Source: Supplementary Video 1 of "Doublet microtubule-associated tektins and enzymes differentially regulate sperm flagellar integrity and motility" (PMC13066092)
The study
The authors make four knockout mouse lines, each lacking one protein attached to the doublet microtubules of the sperm flagellum: the filament proteins TEKT1 or TEKT5, the phosphatase DUSP21, or the kinase TSSK6. They compare fertility, sperm shape, movement and flagellar structure with wild type.

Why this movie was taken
It compares living sperm of the five genotypes by high-speed video. Five greyscale panels, with no fluorescent marker described: a, wild type (top left); b, Tekt1-/- (top centre); c, Tekt5-/- (top right); d, Dusp21-/y (bottom centre); e, Tssk6-/- (bottom right). Mice were 2-4 months old; the methods describe epididymal sperm filmed at 37 °C for 1 s. Recorded at 200 frames per second (5 ms apart), shown at 25, so slowed 8-fold; some frames in the file are repeats. No clock or scale bar. The caption does not say whether sperm were capacitated, or whether heads were tethered to fibronectin as in the waveform analysis.

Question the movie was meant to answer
How do the sperm and their flagella look and move in each genotype, and do any knockouts differ from wild type?

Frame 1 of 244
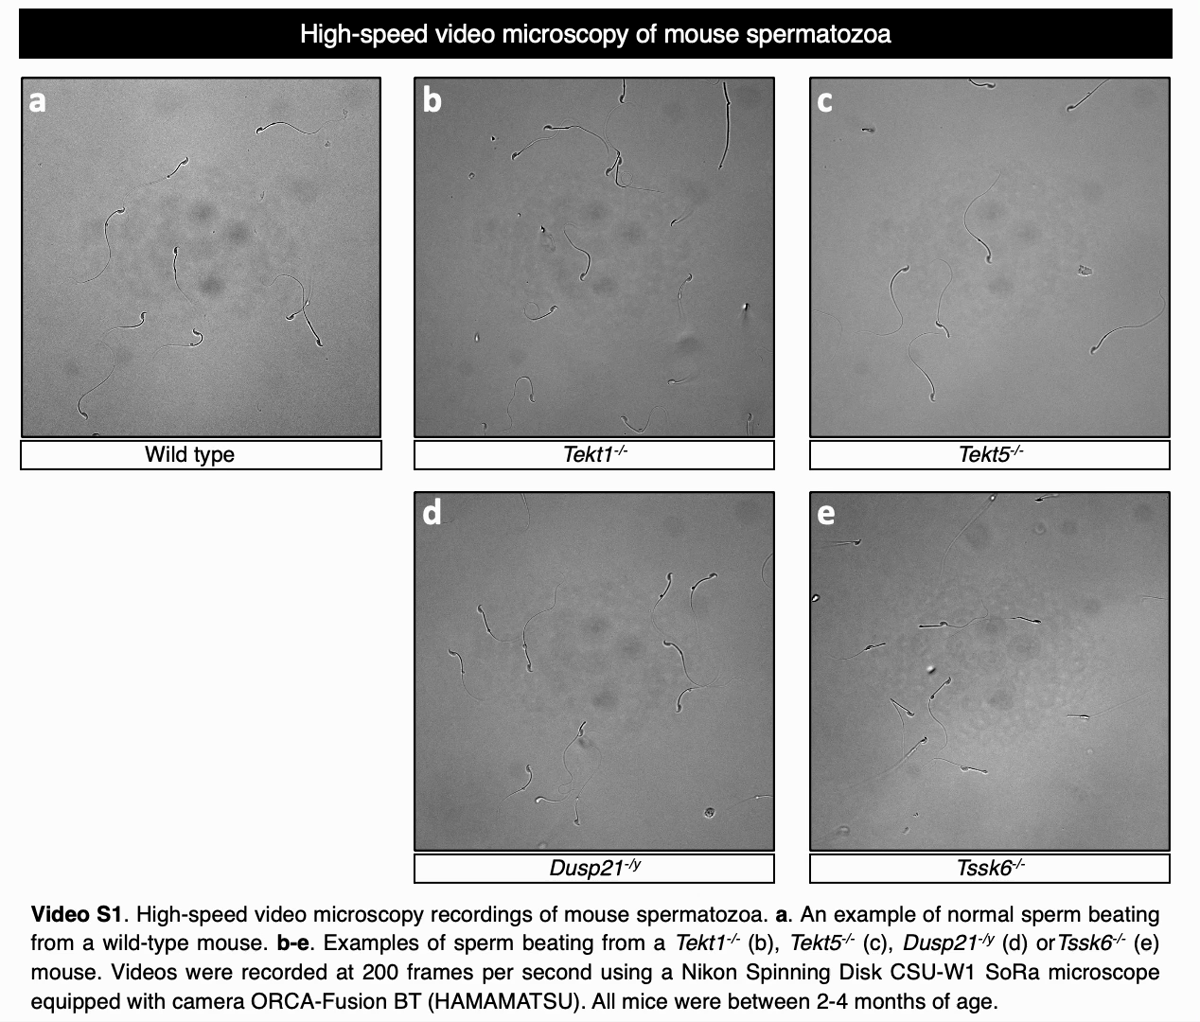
Each cell is an epididymal mouse sperm: a hooked head carrying the DNA, a thick midpiece sheathed in mitochondria, and a long, thinning principal piece. Inside the flagellum, nine doublet microtubules surround a central pair. Dynein motors slide the doublets past one another, and regulated sliding on opposing sides becomes a bending wave that travels toward the tip. TEKT1 and TEKT5 are filament proteins of the doublets, probably stiffening or stabilising them, while DUSP21 and TSSK6 could add enzymatic control or structural support. Removing each one tests whether the flagellum still forms and beats properly.

In this first frame, wild-type flagella are caught in smooth curves at different phases. Most Tekt1-/-, Tekt5-/- and Dusp21-/y sperm have the same overall plan, so a full-length flagellum can still be built. Small swellings at the end of the midpiece, in wild type as well as the knockouts, are probably retained cytoplasmic droplets. Tssk6-/- sperm stand out: several have a straight midpiece that kinks or doubles back about one midpiece-length from the head, near where the principal piece should begin, so the thin tail leaves beside the head. One small Tekt5-/- cell and one lower Dusp21-/y cell look folded in the same way, and two Tekt1-/- tails end in tight coils, so deformed tails are not unique to Tssk6-/-. Other work found more 180° bends in Tekt5-/- sperm (PMC10842264) and reduced motility with abnormal heads in Tssk6 knockouts (PMC12024862). One frame cannot say which cells beat.

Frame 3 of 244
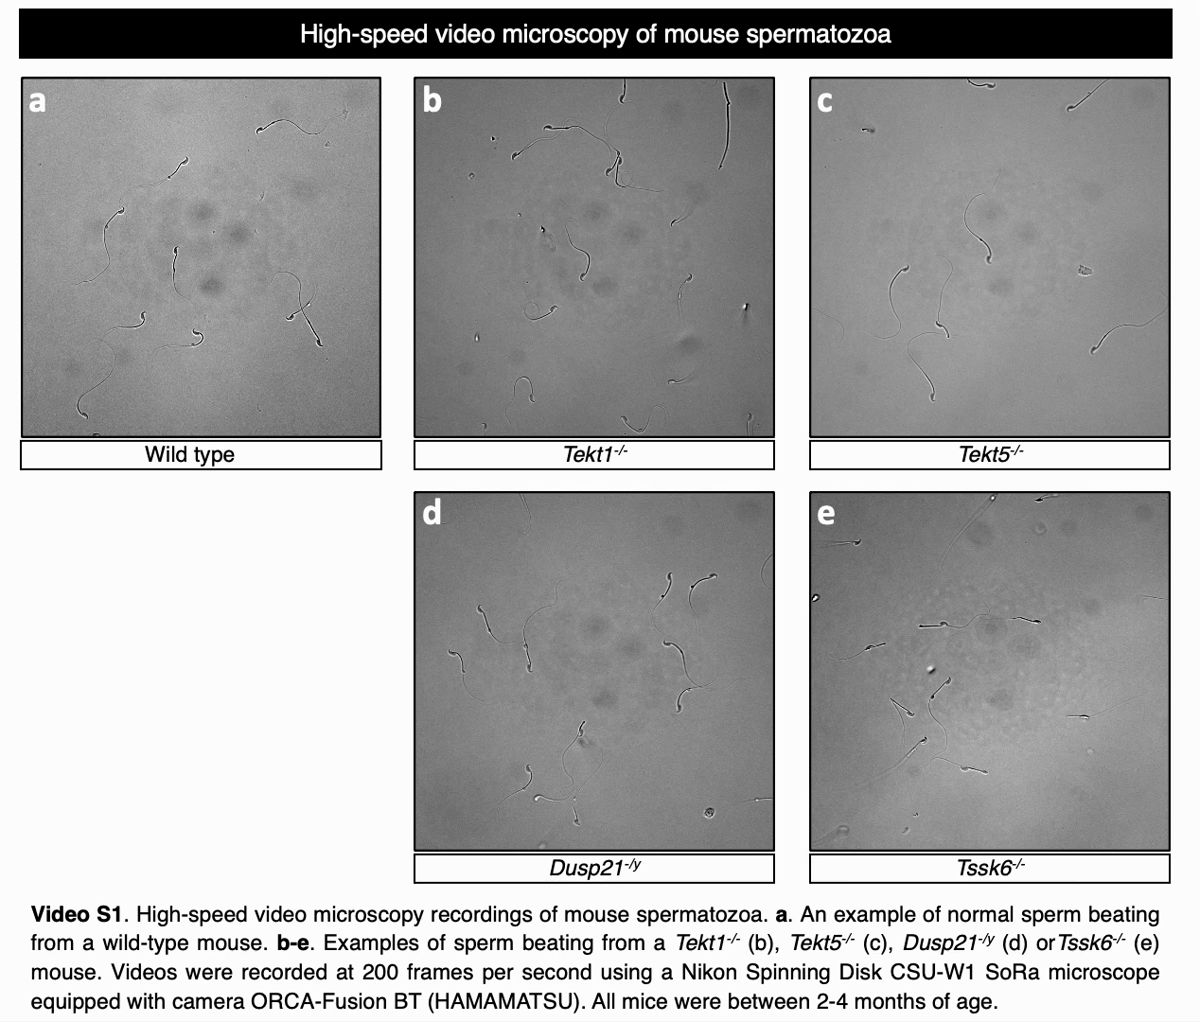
Bends are already travelling along the flagella of the wild-type sperm. In one cell the bend in the principal piece sits slightly farther from the head, and the thin tip has swung round, while the head has barely moved. This is probably dynein activity shifting along the doublets, with the thin distal flagellum swept through a wider arc than the stiffer midpiece. Tekt5-/- tails also change shape, most clearly the central cell, whose distal flagellum now turns more sharply, so loss of TEKT5 does not abolish bending.

Shape changes are smaller in Tekt1-/- and Dusp21-/y sperm. The straight Tssk6-/- midpieces hold still, and the thin tails beyond them have shifted only slightly, most visibly in the left cell of the central pair. That is not yet evidence for or against beating: only about 5 ms has passed, and in earlier work mouse sperm beat at roughly 3-9 cycles per second depending on the medium (PMC4354980), so this is a small fraction of one stroke. The nearly fixed heads could reflect tethering or simply the short interval.

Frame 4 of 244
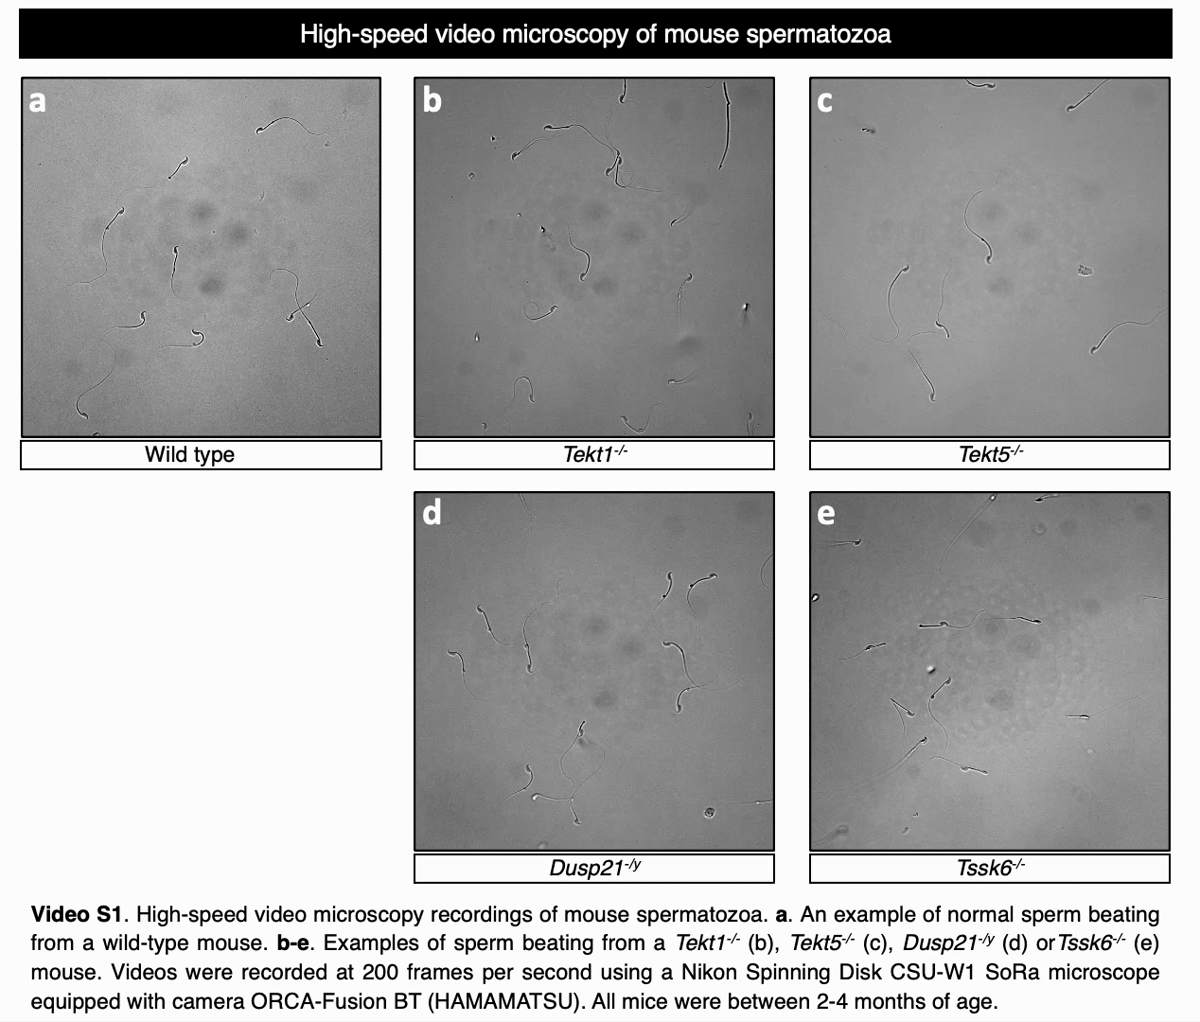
Wild-type flagella carry their bends another step toward the tip, as expected if the zone of active dynein sliding moves along the doublets. In one cell beside the field's centre, the proximal flagellum straightens while the principal piece turns more sharply farther out; in the central cell, the visible distal tail draws inward. The heads stay almost fixed, so the waves are still bending the tails without visible forward travel, which fits tethering but does not prove it.

Dusp21-/y sperm now change more clearly. The thin distal tails among the lower cells bow apart into an open loop, so losing DUSP21 does not stop flagellar bending, at least in these cells; one of them, at the lower left, has also shifted its head slightly, so not every head is held. Tekt5-/- distal tails also shift again, while Tekt1-/- changes remain slight.

Tssk6-/- sperm are not simply inert. Beyond its rigid, folded midpiece, the left cell of the central pair raises a steeper bend in its thin tail within this 5 ms step. A passive tail could be moved by fluid, but the midpieces and the other tails nearby show no matching shift, so active sliding in the principal piece is the likelier reading.

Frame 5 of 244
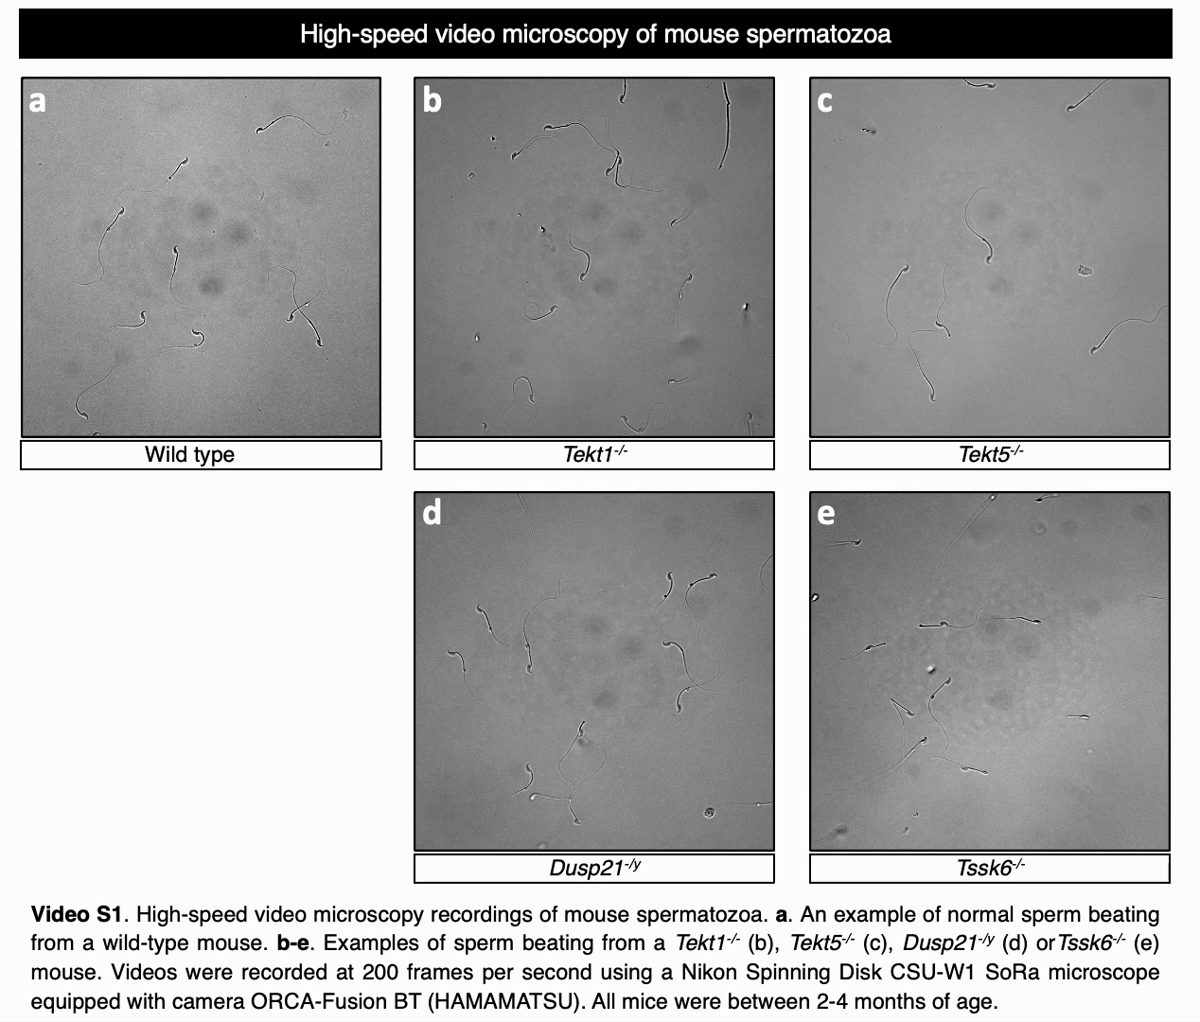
Tekt1-/- sperm now show clear bending. In the central cell, the flagellum just behind the midpiece folds more sharply and the tail beyond it swings upright, while the head stays in place. Doublets lacking TEKT1 can therefore still slide enough to change curvature, at least in this cell; the earlier slight changes probably reflected beat phase.

Tekt5-/- waves keep moving tipward. The lowest cell has a longer straight stretch before its bend, and the curl in the left-hand cell tightens farther along its tail, consistent with dynein activity passing down the doublets. Wild-type principal pieces also keep shifting, and some Dusp21-/y distal tails sweep slightly farther. Most heads are nearly stationary; the lower-left Dusp21-/y cell is the exception, still sliding slowly.

Tssk6-/- midpieces, folded or straight, hold their shape, but the thin tail of the left central cell bends further upward, nearly at a right angle to its base. The defect so far lies in the proximal flagellum: the midpiece looks locked while the principal piece beyond it can bend.

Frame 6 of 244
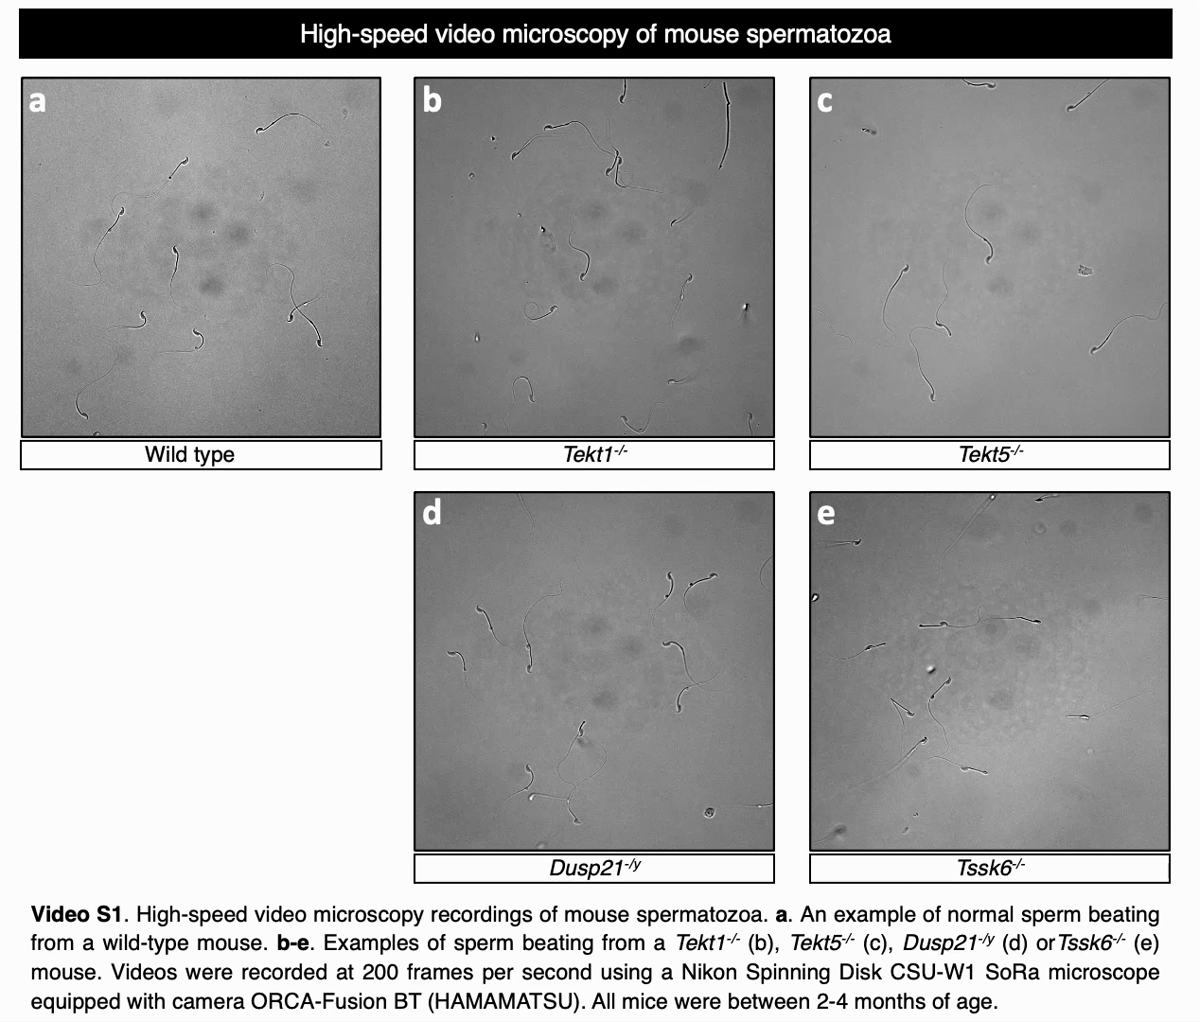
Wild-type flagella pass their bends farther toward the tip, with each cell at its own point in the cycle. In the uppermost sperm, the crest of the arc sits farther from the head and the end of the tail, previously turned up, now slopes down. In the lower central cell, the tight curve just behind the head opens slightly. Probably dynein sliding that formed that bend is giving way to sliding on the opposite side, helped by elastic recoil of the doublets and outer dense fibres. These neighbours are out of phase, as expected if each axoneme sets its own rhythm. Their heads remain almost fixed.

Tekt5-/- distal tails also shift again, so their waves continue. Changes in Tekt1-/- and Dusp21-/y sperm are slight here, which fits a small part of a beat rather than a halt.

In Tssk6-/-, the bend in the left central tail has moved toward the tip and the stretch behind it has flattened, as in a travelling wave. Its folded midpiece, and the rods and folds of its neighbours, keep their outlines. This tail has gone through much of a bend cycle in only about 20 ms, so it is beating fast, with a small amplitude.

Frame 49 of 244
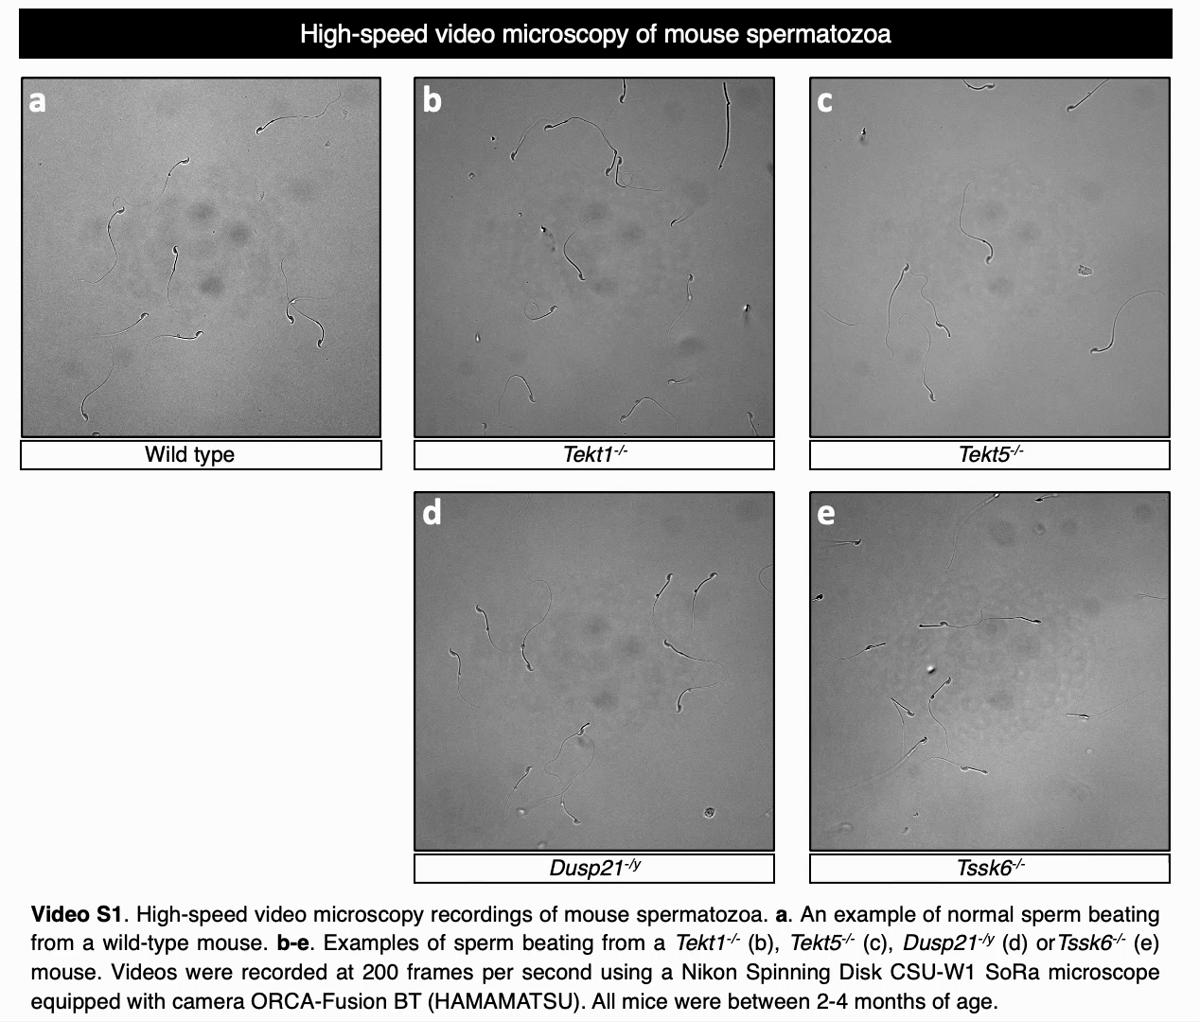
Tekt5-/- and Dusp21-/y flagella switch between opposing curvatures, as wild-type flagella do, so dynein-driven sliding still alternates between opposing sets of doublets without either protein. Over roughly 0.2 s, wild-type sperm complete about two beats, whereas Tekt5-/- and Dusp21-/y sperm complete about one. The tightly curled wild-type lower central cell has opened and extended, several Dusp21-/y midpieces have reoriented, and Tekt5-/- tails carry redistributed bends. Nearly all heads stay in place while their tails sweep, so attachment at or near the head is now much more likely than a short-interval effect. One lower-left Dusp21-/y cell is free and has slid away.

Tekt1-/- activity is uneven and lacks that rhythm. The central tail swings to the other side and a lower cell flips its midpiece, each as one slow excursion. The arched upper cell shifts only slightly, and the coiled cell and long straight tail do not change; these may be dead or stuck.

Tssk6-/- midpieces keep their rods and folds, but at least two thin tails beat beyond them, each through several small, fast cycles: roughly 28 per second in the left central cell and 40-50 in the one below. A tail at the upper edge is also differently curved. The cells are therefore not paralysed; bending is missing from the proximal flagellum.

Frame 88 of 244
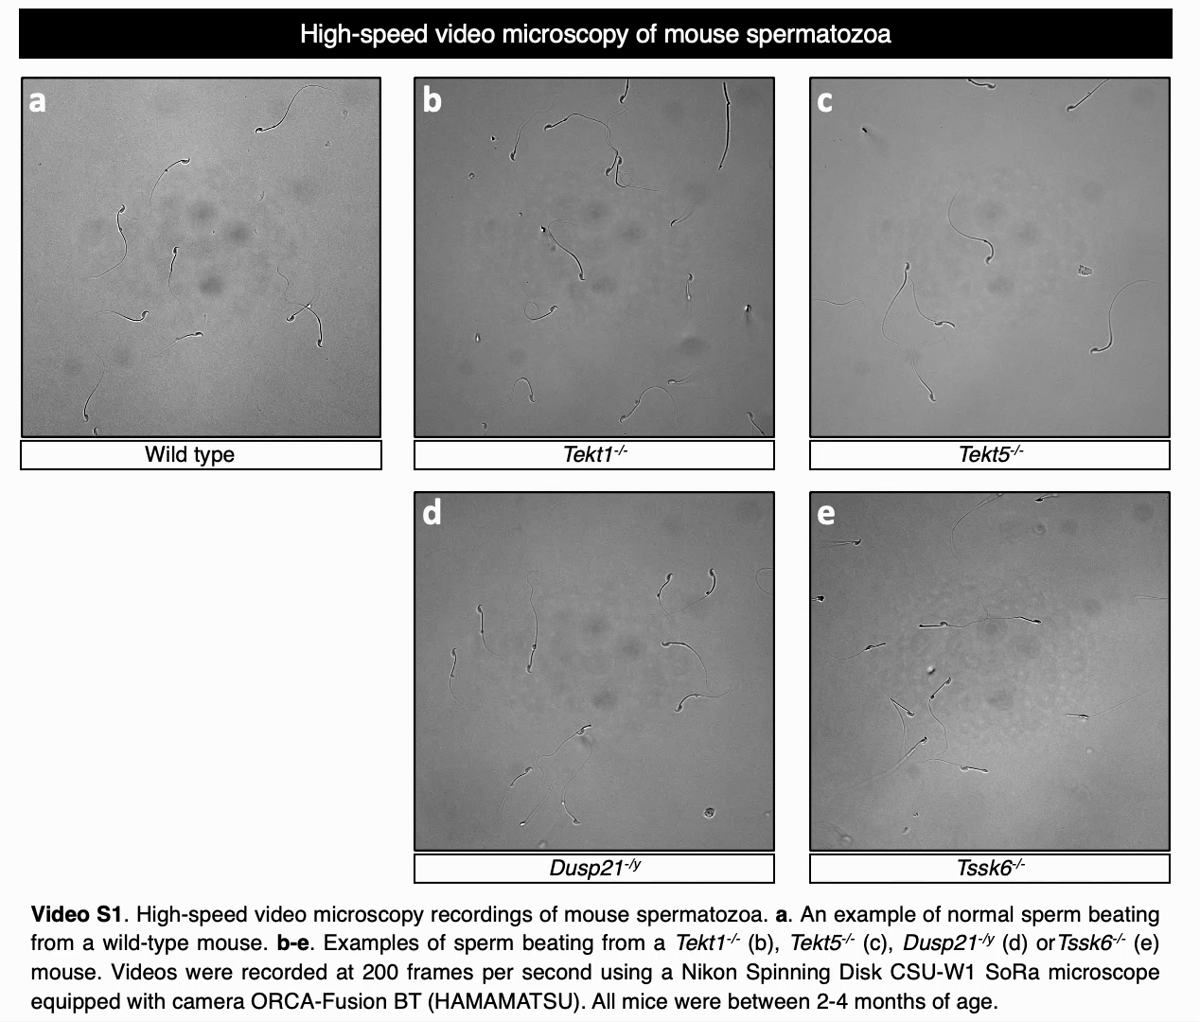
Sustained, ATP-fuelled dynein cycling keeps the wild-type, Tekt5-/- and Dusp21-/y flagella beating about 0.16 s later. Their tails have taken new curvatures while nearly all heads stay put. Among the Dusp21-/y cells, one midpiece on the right has arched strongly, whereas others near the centre and left have straightened. Bending therefore involves the stiff, mitochondria-wrapped midpiece as well as the thin distal tail. The Tekt5-/- and Dusp21-/y midpieces swing through arcs at least as wide as wild type but take longer over each, so flexibility is not lost; the slower rhythm could reflect genotype or a difference in activation state.

Tekt1-/- sperm remain mixed. The central cell has straightened, the tail at the upper left has swung upward, and several lower cells have changed curvature. The arched upper cell shows only small ripples along its tail, and the long straight tail and the coiled cell are motionless. Without counting more cells, the still ones could be dead or stuck rather than an effect of TEKT1 loss.

Tssk6-/- rods and folds are unchanged, yet the thin tails of the left central cell and the one below it keep rippling from base to tip. The tail at the upper edge has changed curvature again. Active sliding persists in these principal pieces while the bent midpieces stay rigid.

